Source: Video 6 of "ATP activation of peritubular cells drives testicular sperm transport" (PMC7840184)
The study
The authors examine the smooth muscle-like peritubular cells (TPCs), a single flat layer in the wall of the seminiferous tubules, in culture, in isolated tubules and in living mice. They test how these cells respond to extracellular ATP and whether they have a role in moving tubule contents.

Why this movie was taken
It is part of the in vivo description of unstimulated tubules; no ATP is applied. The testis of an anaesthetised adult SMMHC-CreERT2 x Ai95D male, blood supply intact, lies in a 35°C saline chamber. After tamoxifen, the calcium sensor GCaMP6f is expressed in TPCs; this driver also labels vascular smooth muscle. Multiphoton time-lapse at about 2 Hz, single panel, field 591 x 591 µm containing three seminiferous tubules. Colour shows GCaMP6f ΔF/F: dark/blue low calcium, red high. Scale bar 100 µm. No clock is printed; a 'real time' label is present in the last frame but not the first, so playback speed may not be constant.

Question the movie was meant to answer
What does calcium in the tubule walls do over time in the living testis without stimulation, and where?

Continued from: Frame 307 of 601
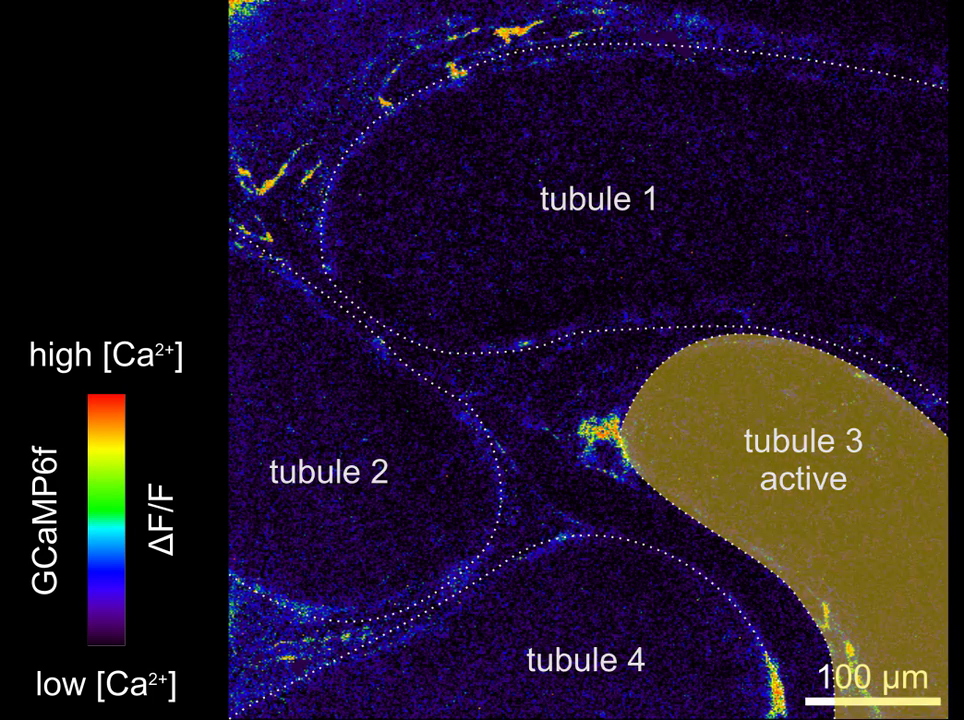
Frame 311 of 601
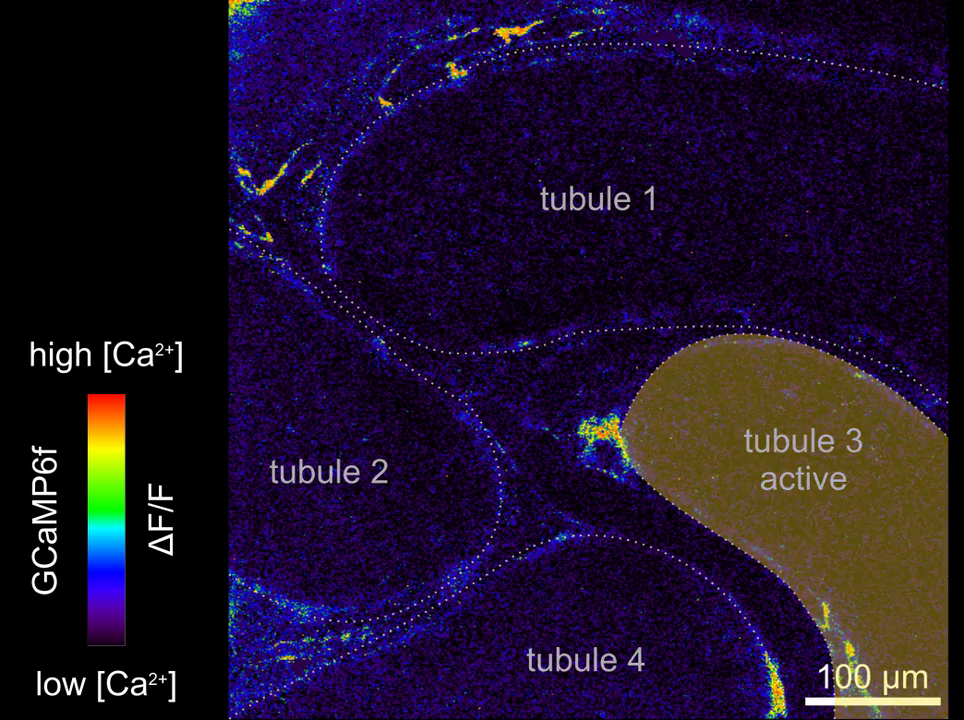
The testis is still held on its opening image, so the TPCs have neither fired nor contracted. The spot on tubule 3's wall facing tubule 1, the segments near the scale bar, the patch at the tubule's end and the speckle all repeat while the shading and lettering continue to fade.

As the shading thins, faint, broken signal is becoming easier to see just inside tubule 3's outline, over its top and along the side facing tubule 4. This is probably the TPC layer at low calcium being uncovered, not cells switching on. It gives a useful baseline: most of this wall starts low, with only a few short stretches raised, so widespread activation would have to appear as new signal in these dim stretches once the recording runs.

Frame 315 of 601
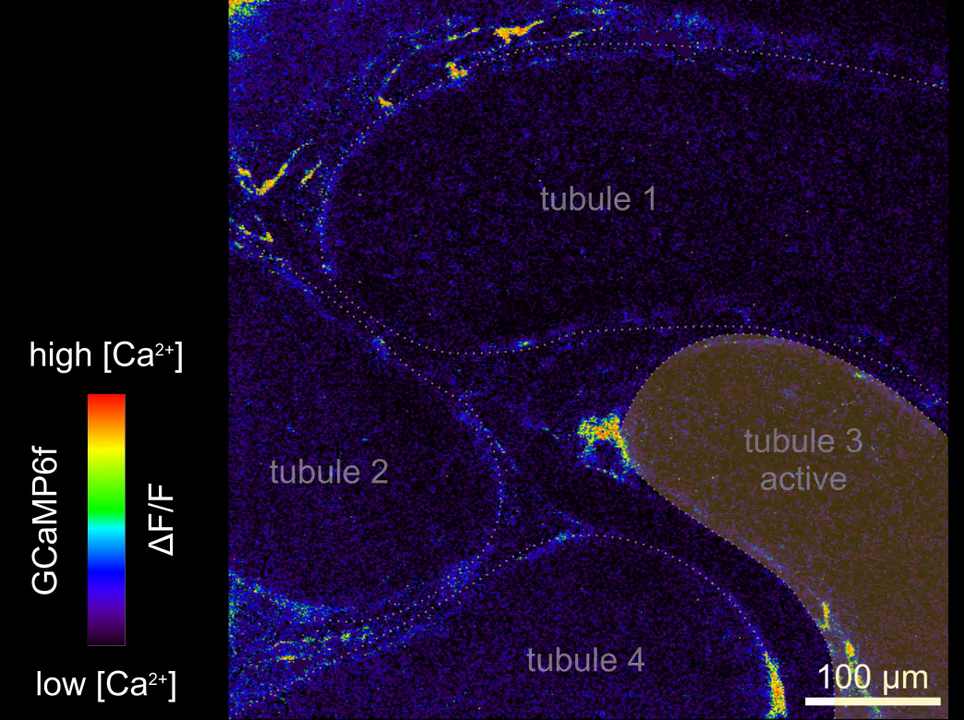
The testis is still held on its opening image, so the TPCs have neither fired nor contracted. The spot on tubule 3's wall facing tubule 1, the segments near the scale bar, the patch at the tubule's end and the speckle all repeat. Only the shading, outlines and lettering have faded further.

The clearing shade continues to uncover the low, broken signal along tubule 3's wall, in the same places and shapes as before, which supports reading it as a low-calcium TPC layer rather than cells switching on. It also leaves a faint small patch visible well inside the tubule, away from the wall. Germ and Sertoli cells should lack the sensor, so this is probably noise or weak background rather than calcium in the epithelium, and it should not be counted as activity unless it changes with time once the recording runs.

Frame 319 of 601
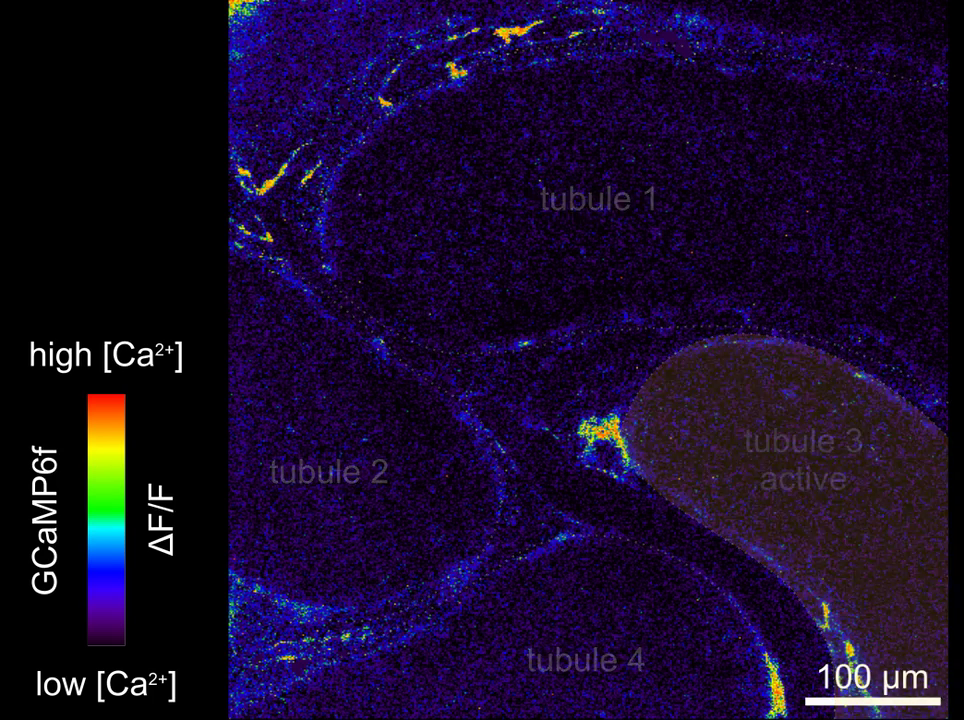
The testis is still held on its opening image, so the TPCs have neither fired nor contracted. The spot on tubule 3's wall facing tubule 1, the segments near the scale bar, the patch at the tubule's end and the speckle all repeat while the shading, outlines and lettering fade almost away.

With the shading thin, the low signal over the top of tubule 3 and along its side facing tubule 4 reads as a fine, patchy line following the wall, as expected for a single flat TPC layer at low calcium. The walls of tubules 2 and 4 look fainter only because their dotted outlines are disappearing, so this is not a fall in TPC calcium. The faint patch inside tubule 3 is also unchanged, but in a held image that cannot tell weak background from a real signal.

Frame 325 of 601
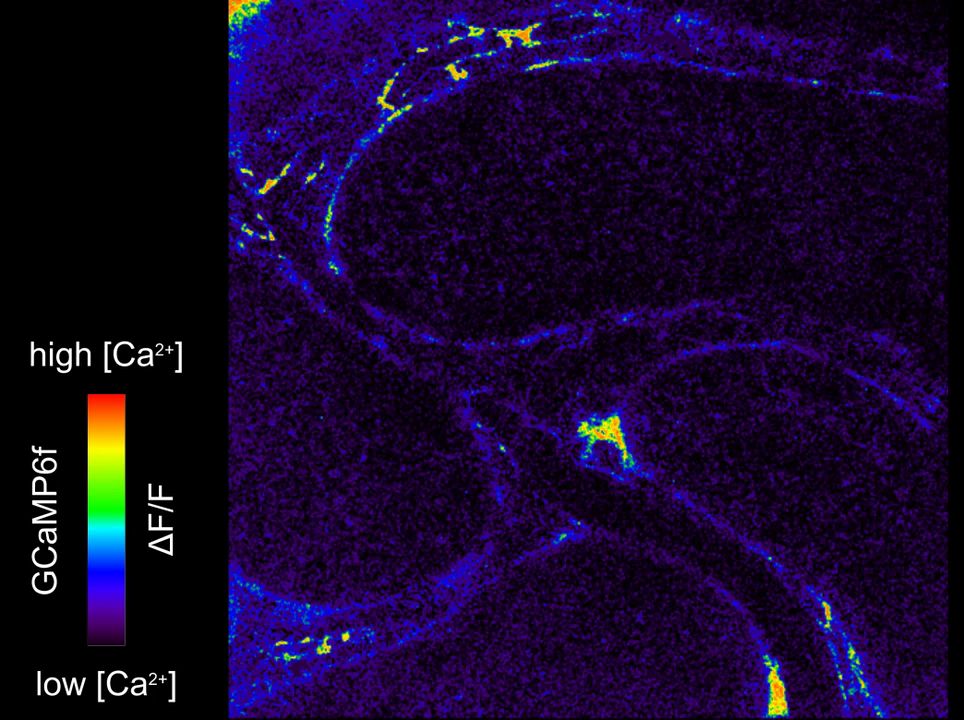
The testis recording finally leaves its held image, and the TPC layer of tubule 3 is still mostly low in calcium: its top and the side facing tubule 4 are thin, dim lines, and the spot facing tubule 1 has faded. The "active" tubule has therefore not yet fired along its wall.

Tubule 1's TPCs are raised instead, along much of the upper wall and most strongly around the rounded end. The speckle also became coarser and smoother at this step, so different averaging or filtering contributes. It cannot explain the whole change, because the walls of tubules 2, 3 and 4 gained far less, so calcium in many tubule 1 TPCs is probably up. That rounded end also lies about 4 µm further inward than in the held image, while the interstitial patch and tubule 4's segment moved less than 1 µm. This could be local contraction, but how much time separates the two images is unknown.

The high segment on tubule 4's wall and the interstitial loop persist across the switch, which weakens the idea that they were brief transients caught by chance. The faint patch inside tubule 3 is now hard to tell from the surrounding background.

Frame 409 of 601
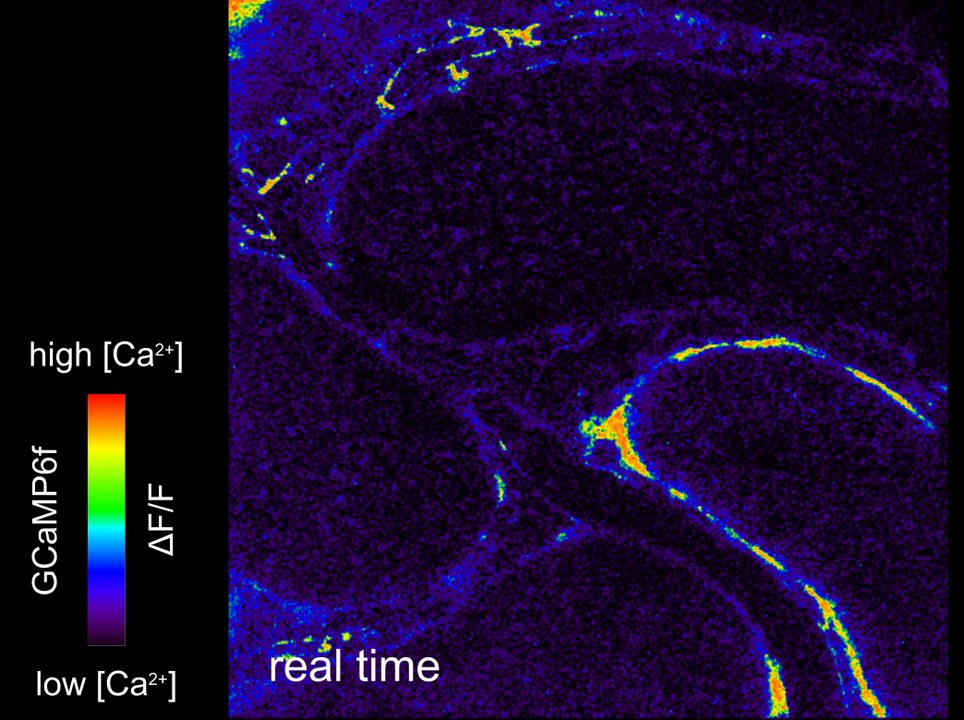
The TPCs of tubule 3 now fire together. Through the six preceding images, about 3 s at the stated 2 Hz, their wall stayed low with only small flickers that did not spread. Then, within one sampling step of about 0.5 s, calcium rose over its top, around its end and down the side facing tubule 4, along about 90% of the nearly 600 µm of visible wall. Elongated bright stretches with dimmer gaps suggest individual TPCs responding to different degrees. The step is too quick to show a starting point or direction, so a fast wave, perhaps through gap junctions or released messengers, and a common trigger both remain possible.

Tubule 1's wall followed its own timing: its raised level fell within about 1–1.5 s, so it was probably the end of a shared event there, and short stretches up to about 35 µm then flashed separately. Tubules 2 and 4 showed only isolated spots of 10–20 µm and did not join in. One cue reaching all walls at once therefore fits poorly. The limb of the patch along tubule 3's end brightened with the wall, supporting a TPC contribution. Tubule 3's wall has not yet moved inward.

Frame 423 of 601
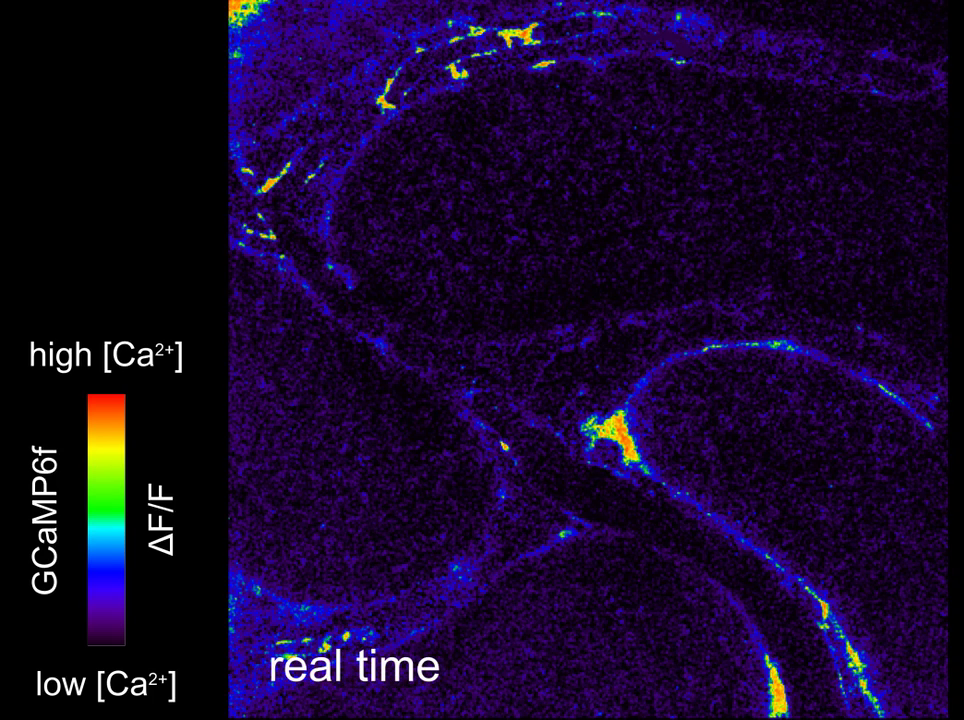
The TPCs of tubule 3 are now lowering their calcium together. Within one sampling step, about 0.5 s, the wall loses roughly 70% of its rise: the bright stretches over its top and down the side facing tubule 4 have shrunk to a thin line with a few brighter points, still above the pre-event level. This was therefore a transient and not a switch to sustained tone. Cells probably pump calcium back into the sarcoplasmic reticulum and out across the membrane. The fall is uneven, least complete around the tubule's end next to the patch, with no clear direction of travel, so it cannot reveal where the rise began.

The patch stays bright and only the tail running along the wall has dimmed, which fits a persistent core plus a TPC part. Tubule 4's bright segment is again unchanged.

Tubule 3's end and the side facing tubule 4 now lie about 1 µm further inward than before the event, while its top has barely moved. Contraction lagging the calcium rise could begin this way, but a shift this small cannot yet be told from tissue movement.

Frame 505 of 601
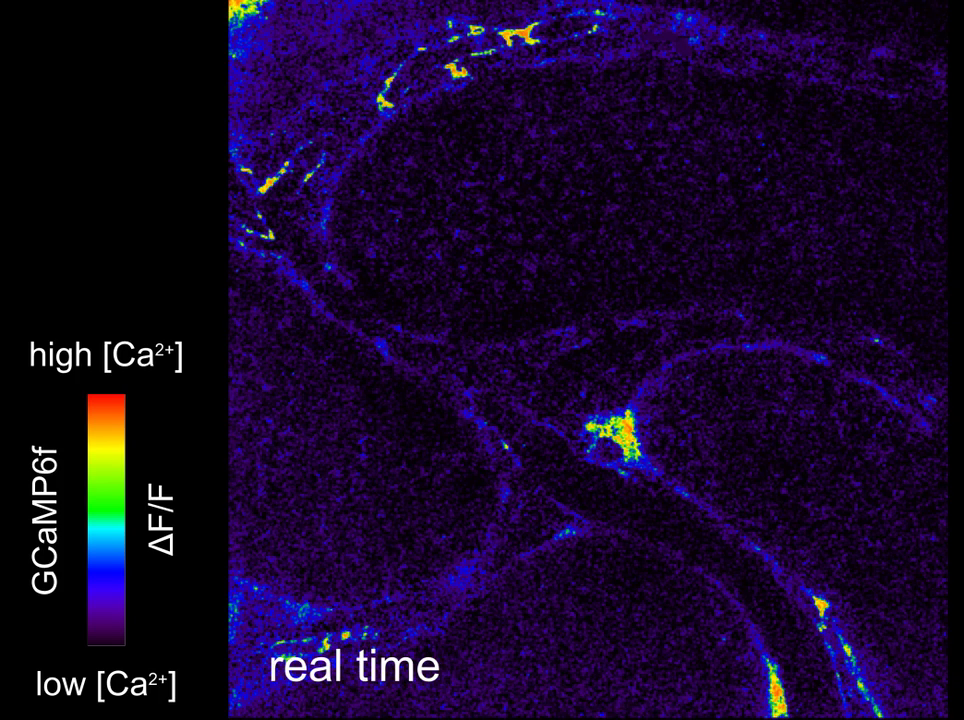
The TPCs of tubule 3 fire a second, weaker shared event before they recover. Calcium stops falling for about a step, then about 1.5 s after the first rise many separate stretches, each roughly 7–20 µm, brighten at once over the top, down the side facing tubule 4 and near the scale bar. About half of the wall is raised, and the average increase is a little under half of the first. The wall is back to its earlier level about 1 s later. Fewer cells take part, perhaps because many are still refractory or their stores are partly empty.

The tubule itself narrows in this interval. Its end moves inward by about 4–5 µm, the upper side facing tubule 4 by about 3 µm and the top by 1–1.5 µm, so its section shrinks by about 5%. Tubules 1 and 2 widen slightly and tubule 4's facing wall bulges toward it. Walls converging from several sides do not fit simple drift. Most of the narrowing comes within about 2 s of the first calcium rise and it then holds while calcium is low, as expected if force outlasts calcium in smooth muscle; a tilt of the imaging plane is less likely but not excluded. The patch changes shape partly because it is carried inward with the wall.

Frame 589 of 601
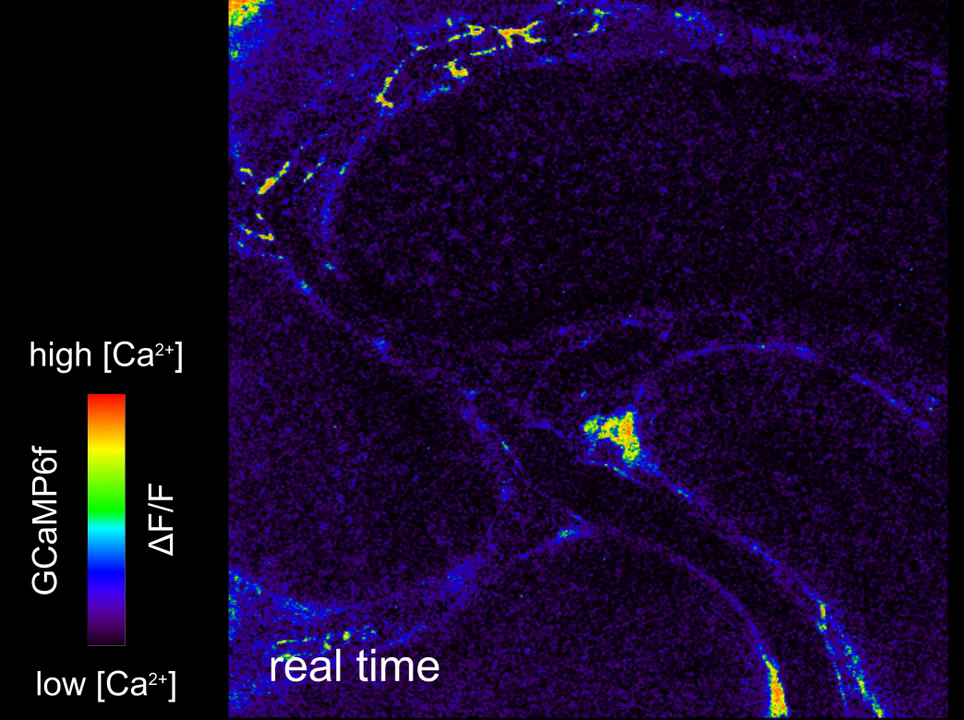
The TPCs of tubule 3 return to small, local calcium events after the shared transients. Short stretches of wall rise one after another: beside the patch at the tubule's end, then over the top. Next, several separate stretches over the top, facing tubule 4 and near the scale bar rise at about the same time, raising about a quarter of the wall, with dim wall between them. Finally about 30 µm of wall just below the patch rises. Each lasts about one sampling step, 0.5 s, and all have subsided by now. Each stretch is probably one or a few cells. The near-simultaneous group could be a weak common trigger that recruited only the most excitable cells, or coincidence; it does not look like a travelling wave.

The patch's core held its shape while its wall-side limb flared, so the core is largely persistent, with TPCs along that limb. Tubule 4's segment stayed high, without comparable events along its wall.

Tubule 3 stays about 5% narrower although its wall calcium is mostly low, so any relaxation is slow. Inside tubule 1, the epithelium or contents slide along the tubule toward its rounded end, bringing their total shift to about 10 µm, while the wall alongside moves only about 3 µm. Tubule contents can therefore shift relative to the wall, although nothing here shows which wall drove them.

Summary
Peritubular cells (TPCs) form a thin, smooth muscle-like sheet around each seminiferous tubule. In smooth muscle generally, a calcium rise activates myosin and tightens the wall. The recording is held on its opening image through about frame 323. It then shows 20 successive images, each held for about 14 frames; at the stated 2 Hz that is about 0.5 s per image and 10 s in all, which fits the "real time" label.

Tubule 1's wall was raised at the start and fell within about 1–1.5 s, while tubule 3's wall was low with isolated flickers. At frame 409, within one step, calcium rose along about 90% of tubule 3's visible wall, which is nearly 600 µm long. It lost about 70% of the rise in the next step, rose again more weakly at frame 451 in about half of the wall, and was back near its earlier level by frame 479. Short local events followed, some at about the same time (frame 547). Tubule 4's wall did not join in; its one bright segment, and the core of the patch at tubule 3's end, stayed high throughout and may not report changing calcium. From frame 423 tubule 3 narrowed, its section shrinking about 5–6% by frame 465 and staying small, which is best read as a contraction.

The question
The movie answers this well for one field and 10 s. Without added ATP, TPC walls in the living testis generate calcium signals at two scales: local events in short stretches of wall, and shared transients along most of one tubule. Frames 325–395, 409, 423, 451 and 479 show the baseline, first rise, fall, second rise and recovery in tubule 3; frames 519–561 contain later local events. Tubules act on their own timing: tubule 1 was raised about 3 s before tubule 3 fired and later showed only local flashes, and tubules 2 and 4 showed only isolated spots. Two shared rises in one tubule cannot establish a rhythm. The sampling cannot show where a rise began, whether it travelled as a wave, or what triggered it.

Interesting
1. *One wall fires shared and local events, and the second shared event is weaker.* About 1.5 s after the first rise only about half of the wall fired again. Recruitment may depend on a threshold, on coupling between TPCs, or on refractory cells and partly emptied stores. I am confident in the pattern, but not in the mechanism. Faster imaging of onset times, with gap-junction or purinergic blockers, would separate coupling, released messengers and a common trigger.

2. *Each tubule keeps its own timing.* Tubule 4's facing wall did not follow tubule 3 across the thin interstitium, and tubule 1 was active earlier. Tubules lack pronounced innervation [PMC9037061], so the cue may come from within the tubule, perhaps linked to its spermatogenic stage, or local excitability may differ. I am fairly confident that the tubules differ here. Staging tubules after repeated recordings and applying ATP locally to each wall would test the cause.

3. *Narrowing follows the calcium and outlasts it.* Tubule 3's end, top and upper side facing tubule 4 moved inward by about 1–5 µm, mostly within 2 s of the first rise, after 3 s of stillness, while tubules 1 and 2 widened slightly. It had not reopened 6 s after calcium recovered least its second rise, so relaxation may be slow. Tubule 1's epithelium or contents also slid about 10 µm along its axis. I am fairly confident of contraction, less so of what moved the contents; a shift of the imaging plane remains possible. Volume imaging with tracked luminal sperm, and a myosin blocker, would decide.

